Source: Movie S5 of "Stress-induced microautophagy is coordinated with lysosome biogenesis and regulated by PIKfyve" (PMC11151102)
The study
The authors treat cultured human MCF10A breast epithelial cells with drugs that stress lysosomes, mainly the proton ionophores Monensin (sodium-proton) and Nigericin (potassium-proton), and study how lysosomal membrane is turned over and how the cell responds.

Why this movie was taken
It checks the state of the lysosomes under the drugs used. Cells express GFP-Galectin3 (GFP-Gal3, green), a reporter of lysosome rupture, which is read out as GFP puncta. Four labelled panels, left to right: Control, Monensin, Nigericin, and LLOMe (a dipeptide used in earlier studies of lysosome damage). Listed doses are Monensin 50 µM and Nigericin 25 µM; LLOMe is printed as 0.5 µM. Widefield epifluorescence at 37°C, started immediately after treatment. The printed clock runs from 0 to 240 min in 49 frames, so about 5 min per frame if evenly spaced, although the methods state 10 min intervals. No scale is given.

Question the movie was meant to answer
Does the distribution of GFP-Gal3 change under each treatment, and if so, when and how?

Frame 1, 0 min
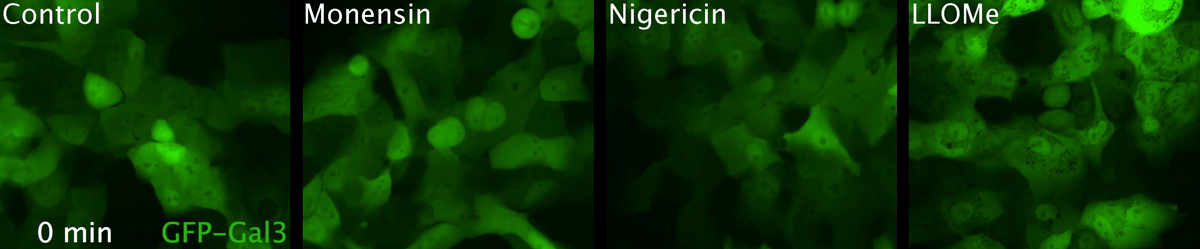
These MCF10A epithelial cells carry GFP-Gal3, a cytosolic lectin that serves as a sensor of lysosome integrity. Its ligands, β-galactoside sugars, line the inner face of the lysosomal membrane, out of reach while that membrane is whole. If the membrane tears, galectin-3 enters, binds the sugars and concentrates into puncta. The drugs stress lysosomes differently. Monensin and nigericin exchange protons for sodium or potassium, which should dissipate the pH gradient and can swell the compartment osmotically without necessarily tearing it. LLOMe, from other work, is polymerised by lysosomal cathepsin C into membrane-disrupting products.

In control, monensin and nigericin cells the sensor is still free: it fills cytoplasm and nucleus smoothly, with no clear puncta. In the control close-up, the paired dark spots are probably nucleoli, which exclude the protein. Brightness differs between neighbours, probably through expression level and, in rounded cells, thickness, so distribution is the readout rather than intensity.

The LLOMe cells already differ, with cytoplasm mottled by many small dark gaps around the nucleus. These are probably swollen vesicles that exclude GFP-Gal3, so their membranes may still be sealed to it. Either LLOMe acted before the first image or these cells began more vacuolated; this frame cannot distinguish them.

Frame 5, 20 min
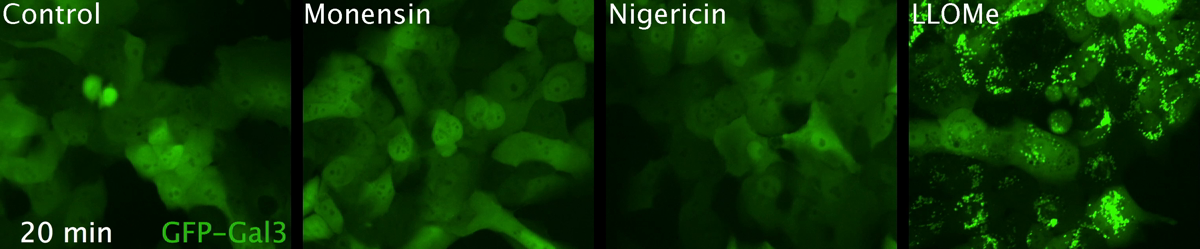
LLOMe is rupturing lysosomes within minutes. By 5 min many cells have gathered GFP-Gal3 into puncta around the nucleus. The puncta multiply steeply to 10 min and keep increasing, more slowly, to 20 min. The diffuse cytoplasmic and nuclear pool fades in many of these cells, as expected if free sensor is captured on exposed luminal sugars.

Puncta arise in the same perinuclear regions as the earlier dark gaps, which thin out there; this supports those gaps having been swollen, still-sealed lysosomes. Two adjoining large cells lag. Both keep gaps and diffuse sensor at 5 min; by 20 min one has scattered puncta and the other only a few. Differences in LLOMe uptake or cathepsin C activity could explain this.

Monensin and nigericin cells show no clear puncta, so there is no sign of tears large enough to admit galectin-3. Small dark gaps become more evident in some monensin cells, possibly early vacuolation.

Cells already in mitosis go on dividing under drug. A round monensin cell with a dark bar, probably its metaphase plate, elongates at 10 min and is two by 15 min, without puncta. A rounded LLOMe cell gains puncta, yet becomes two bodies by 15 min, probably dividing despite rupture. A rounded control cell divides between 15 and 20 min.

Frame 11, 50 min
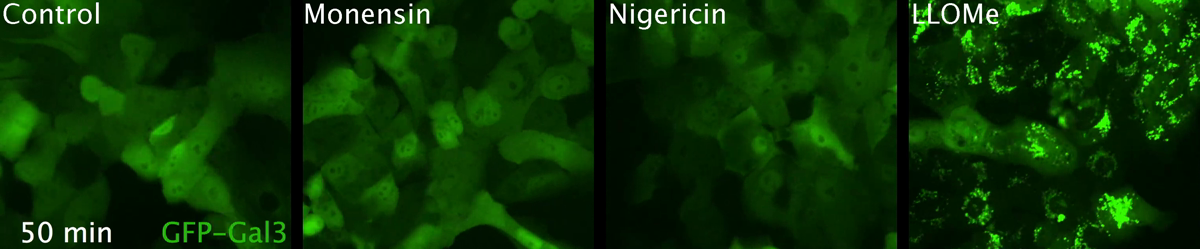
LLOMe-treated cells have moved from a burst of rupture to a persistent damaged state: the punctate signal peaks around 30-40 min and barely changes to 50 min. Most cells keep bright GFP-Gal3 puncta around their nuclei, many now in coarser clumps, probably because damaged lysosomes cluster or more sensor binds each one. Persistent puncta don't prove the holes stay open, since galectin-3 could remain bound after resealing. One of the two lagging cells is still accumulating damage: its scattered puncta become a dense, bright cluster beside the nucleus. Its neighbour stays largely diffuse, so rupture is not synchronous. A second rounded LLOMe cell, already carrying puncta, separates into two at 30-35 min, probably by division.

Monensin and nigericin cells show no clear puncta. Fine dark gaps persist in some monensin cells, compatible with swelling without galectin-accessible tears. Two monensin cells round up at 25-30 min and one divides by 45 min, so mitotic entry is still possible under the drug. In one nigericin cell the cytoplasm dims by about a third while its nucleus stays bright, through thinning or a large compartment that excludes the sensor; the frames cannot say which.

In control, the two new cells dim as they flatten and spread. A neighbour brightens while narrowing, probably by thickening. Neither forms puncta, so these brightness changes don't report lysosome damage.

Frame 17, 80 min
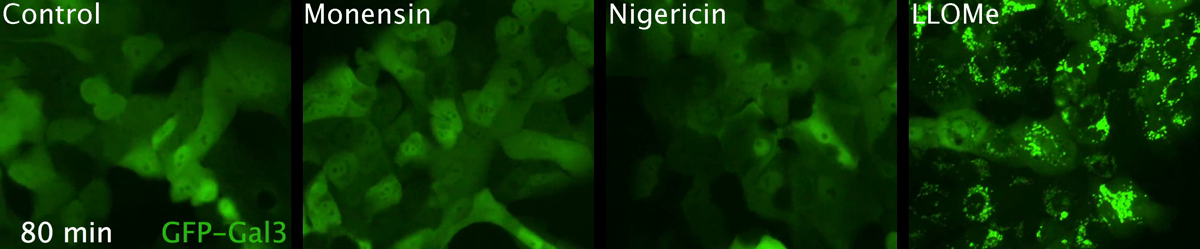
LLOMe-damaged lysosomes stay marked through 80 min, so the cells have reached a near-plateau, with neither a second wave of rupture nor broad clearance. GFP-Gal3 puncta shift and cluster around nuclei and still carry over 90% of their peak signal. In the late-responding cell they persist as distinct bright spots beside a remaining diffuse pool, so capture of the sensor is still incomplete there.

Monensin and nigericin cells form no puncta well past the time LLOMe needed, which weakens the idea that their rupture is merely a few minutes slower. Ion exchange may still be disturbing their lysosomes, but this reporter cannot show pH loss or small leaks. The second rounded monensin cell divides by 55 min, so the drug does not block a mitosis already under way.

A control cell probably divides: its nuclear outline fades by about 60 min, it rounds and brightens through 75 min, and two compact bodies stand apart by 80 min. Separation of overlapping cells is less likely but possible. Its brightening is cell-wide, without puncta, and therefore probably reflects thickness.

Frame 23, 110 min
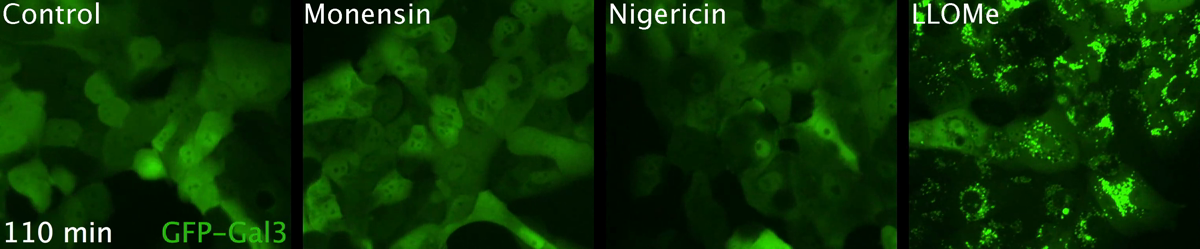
LLOMe-treated cells remain in the damaged state, with GFP-Gal3 still on abundant perinuclear lysosomes at 110 min, but the mark has begun to weaken: the punctate signal is about 85% of its peak. The sensor is probably being lost slowly from some lysosomes, though bleaching of bound protein could contribute. The marked compartments are also being rearranged: the densest cluster loosens slightly into separable granules, while puncta in the late-responding cell spread more widely around its nucleus. That cell shows clearer small dark gaps among its puncta, probably swollen vesicles that exclude the sensor, so closed and ruptured compartments may coexist. Whether the gaps are unruptured lysosomes, resealed ones or other vacuoles cannot be told from galectin alone.

Monensin and nigericin cells still show no clear puncta. Small dark gaps remain evident in some monensin cells, compatible with vacuolation without galectin-accessible rupture. The dimming nigericin cell has lost about half its cytoplasmic signal but keeps a bright nucleus.

In control, the two bodies from 80 min flatten, supporting the earlier division. Another cell probably divides near the edge of the field, thickening to 100 min and becoming two joined bodies at 105 min. A further cell rounds and brightens by 110 min, without puncta, perhaps entering mitosis or simply contracting.

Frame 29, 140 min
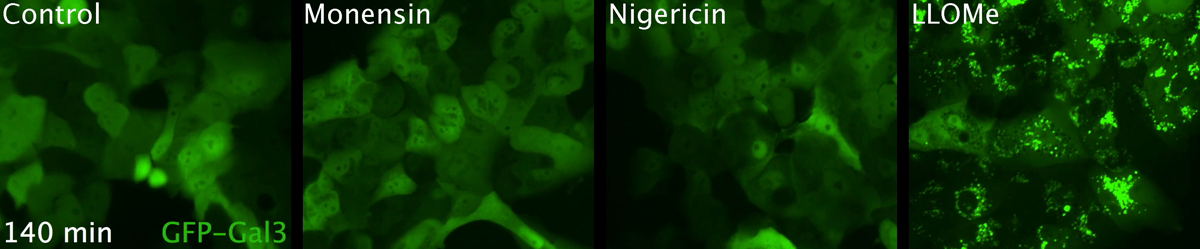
A control cell completes division, which shows that its rounding at 110 min was mitotic entry, not simple contraction. It becomes a compact sphere by 120-125 min, pinches in the middle at 130 min as a cleavage furrow forms, and is two separate daughters by 135 min. The furrow probably closes by actomyosin contraction, which this reporter doesn't label. GFP-Gal3 is shared between both daughters without visible puncta. Other human cells leak a few weakly galectin-3-positive lysosomes near the chromatin in mitosis (PMC6957743), and signals that faint would probably be lost here; the brightening again fits rounding.

In monensin cells the dark gaps become more distinct, most clearly in central cells whose cytoplasm is now mottled with them. Progressive swelling of sodium-loaded acidic compartments probably explains this. Still no puncta form, so the membranes seem to stretch without admitting galectin-3; in fibroblasts too, monensin-swollen vacuoles lack galectin-3 (PMC12128658). Nigericin cells likewise form no puncta.

LLOMe cells retain abundant perinuclear puncta that shift position, but the punctate signal continues its slow decline, to about 80% of peak. The damaged state persists while its mark weakens.

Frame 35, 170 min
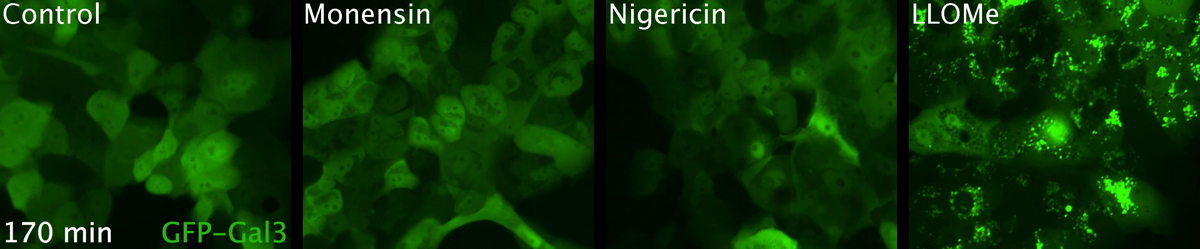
The LLOMe cells stay damaged, with GFP-Gal3 still held on perinuclear lysosomes at 170 min, but the mark keeps fading: the punctate signal is now about 70% of its peak. The diffuse pool does not fall with it in most cells, so bleaching of the whole field is unlikely to be the full explanation; slow release, clearance or quenching are all possible. In the late-responding cell, bright puncta and small dark gaps persist side by side within a diffuse pool, and small gaps are also appearing in other cells that still carry puncta. Ruptured lysosomes therefore probably coexist with vesicles closed to the sensor. The bright, blurred body that appears at 165 min and lies over the late-responding cell at 170 min is not new rupture: it moves too far between images and is out of focus, so it is probably a detached, rounded cell or fragment drifting above the layer. Whether LLOMe killed it cannot be seen.

The control daughters dim and enlarge as they flatten and spread after division, without puncta. Monensin cells keep their dark gaps, while one bright nigericin cell narrows, probably by contracting or retracting. Neither ionophore produces clear puncta, so galectin-accessible rupture remains undetected nearly three hours into treatment.

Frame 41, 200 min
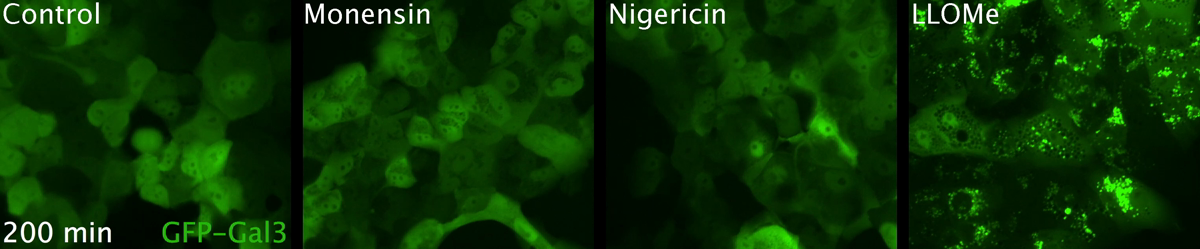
LLOMe cells are vacuolating again as their rupture mark fades. By 200 min round dark gaps spread through several cells that also carry puncta, probably newly swollen vesicles whose membranes exclude GFP-Gal3. The punctate signal meanwhile falls to about 65% of its peak, with no new wave of rupture. Damaged lysosomes still move: in one cell an arc of puncta along the nucleus draws together into a compact cluster, probably by transport along microtubules or sticking between damaged membranes. The drifting body leaves the field after 180 min, and the puncta beneath it are unchanged, supporting a loose cell or fragment.

The two adjoining late-responding cells differ sharply. One carries puncta among its gaps; its neighbour keeps diffuse sensor around many small vacuoles and one large one, with almost no puncta. Vacuolation and galectin-accessible rupture are therefore separable even under LLOMe, perhaps through differences in cathepsin C activity.

Dark gaps remain distinct in monensin cells, and a few appear beside the nucleus of one nigericin cell; neither treatment gives clear puncta. One control cell rounds up by 195-200 min, possibly entering mitosis, though contraction is equally possible so far.

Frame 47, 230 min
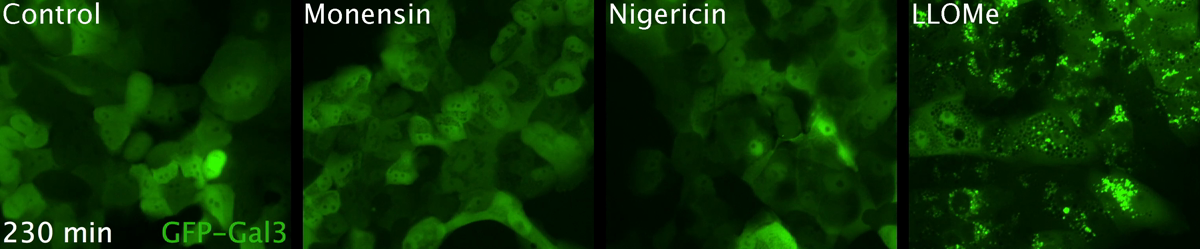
Control cells keep cycling, and the cell that rounded by 195-200 min was indeed in mitosis: it elongates at 210 min and is two bodies by 215 min, which dim as they settle. Two others follow. One at the edge of the cluster rounds at 205 min, shows a faint dark band at about 215 min, probably its metaphase plate, and divides at 225-230 min. A neighbour of the first still has nucleoli at 200 min, then retracts its pointed edge, loses its nuclear outline and becomes a bright sphere by 220-225 min. By 230 min it is elongated with faint dark bands and a slight waist, probably anaphase or early cytokinesis, with separating chromosomes excluding GFP-Gal3. None shows puncta, so the brightening again fits increased thickness.

LLOMe cells still hold perinuclear puncta nearly four hours on, but the punctate signal has dropped to little more than half its peak, and dark vacuoles are now conspicuous in many cells. The two adjoining vacuolated cells keep their contrast, one with puncta among gaps and the other almost without, so vacuolation still doesn't lead to galectin capture there. Monensin cells keep their gaps, and neither ionophore gives clear puncta, arguing against delayed large-scale rupture within this window.

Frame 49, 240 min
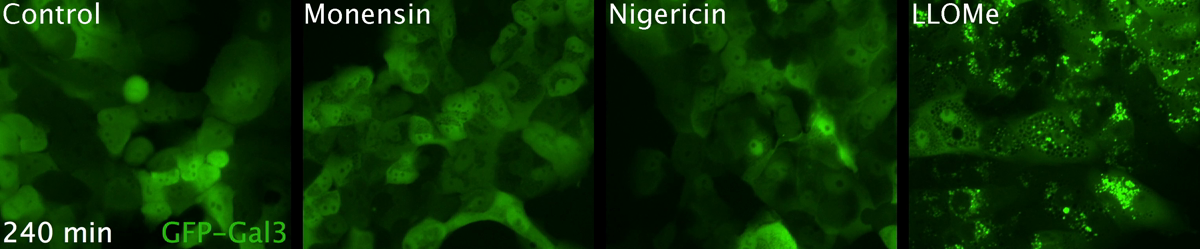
Control cells are still dividing at the end of the movie. The cell suspected of anaphase is cleaved into two daughters by 235 min, each with a faint dark band, supporting the bands as separating chromosomes that exclude GFP-Gal3. By 240 min the bands have faded, as expected if chromatin decondenses and nuclei re-form, and the daughters dim. A second cell shortens from an elongated shape at 230 min to a bright sphere without visible nucleoli by 240 min, probably entering mitosis, though its division isn't seen. Neither forms puncta.

LLOMe cells still hold GFP-Gal3 on perinuclear lysosomes, so much of the damage marked within minutes remains marked at four hours, but the punctate signal is only about 55% of its peak and many cells are filled with dark vacuoles. Partial recovery or slow clearance is plausible; in other cells near-complete removal takes many hours after LLOMe washout and depends on autophagy (PMC13358411). Whether the membranes have resealed is unknown.

Monensin cells keep their dark gaps, and neither ionophore gives clear puncta. One nigericin cell at the field edge shrinks into a bright, lumpy body, probably contracting or dying. Within this window only LLOMe visibly causes galectin-accessible rupture; the ionophores' stress probably acts through ion and osmotic imbalance, although smaller leaks would escape this reporter.

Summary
GFP-Gal3 is a free cytosolic lectin until a lysosome tears and exposes its luminal β-galactosides, which then capture it as puncta. At 0 min the sensor is diffuse in all four conditions, though LLOMe cells already contain small dark gaps, probably swollen vesicles. By 5 min many LLOMe cells form perinuclear puncta, which multiply steeply to 10 min and peak around 30-40 min, while the diffuse pool fades in many cells. The response is not synchronous: of two adjoining large cells that lag, one gains scattered puncta by 20 min and a dense cluster by 50 min, and the other almost none. The marked lysosomes then shift and regroup; their punctate signal holds to about 80 min and declines slowly to about 55% of peak by 240 min, while dark vacuoles reappear in many LLOMe cells from about 170 min. Monensin cells form no clear puncta while dark gaps become more distinct, especially by 140 min, probably through osmotic vacuolation. Nigericin cells also form none, although the cytoplasm of one dims by half around a bright nucleus. Control cells round up and divide repeatedly without visible puncta, so their brightening probably reflects thickness. Divisions under way early also finish in the monensin field, and probably in the LLOMe field.

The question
GFP-Gal3 forms puncta clearly only under LLOMe: they appear by 5 min, dominate most cells by 20-50 min and persist, weakened, at 240 min. Control, monensin and nigericin cells show no clear puncta, including at 50, 140, 200 and 240 min. The movie answers clearly for large, galectin-accessible rupture in these fields, with LLOMe showing that the reporter can respond. It agrees with fixed fibroblasts, where monensin-swollen vacuoles lack galectin-3 (PMC12128658). It answers only partly for lysosome state: proton leak, small holes and rapid resealing would be missed, faint puncta could be lost in widefield blur, and persistent puncta don't show that membranes remain open. One field per condition also limits generality.

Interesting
1. Two adjoining LLOMe cells differ: by 200-240 min one has puncta among vacuoles, while the other is vacuolated with almost none. Swelling and rupture may be separable, perhaps through cathepsin C activity. The contrast is clear, the cause speculative. Test with a cathepsin C activity probe or inhibitor, plus LAMP1 imaging to identify the vacuoles.

2. The LLOMe punctate signal falls by nearly half from its peak while the diffuse pool does not fall in step and new vacuoles appear. Clearance, release after resealing, quenching, or bleaching of sensor that stays bound could each contribute. The decline is measured, its cause unknown. Test by LLOMe washout, with LysoTracker for re-acidification, photobleaching of puncta and an autophagy marker.

3. Divisions under way early finish under treatment: monensin cells divide by about 15, 45 and 55 min, and two LLOMe cells carrying puncta probably divide by 15 and 30-35 min. I saw no clear division in treated fields after 60 min, against about six in control (two probable). Rupture may not stop a mitosis in progress, while lysosomal or ionic stress might delay later entry. Confidence in the second part is low: fields are small, starting densities differ, and dim LLOMe cells are hard to score. Test by counting mitoses in many fields with a chromatin marker and cell-cycle reporter.

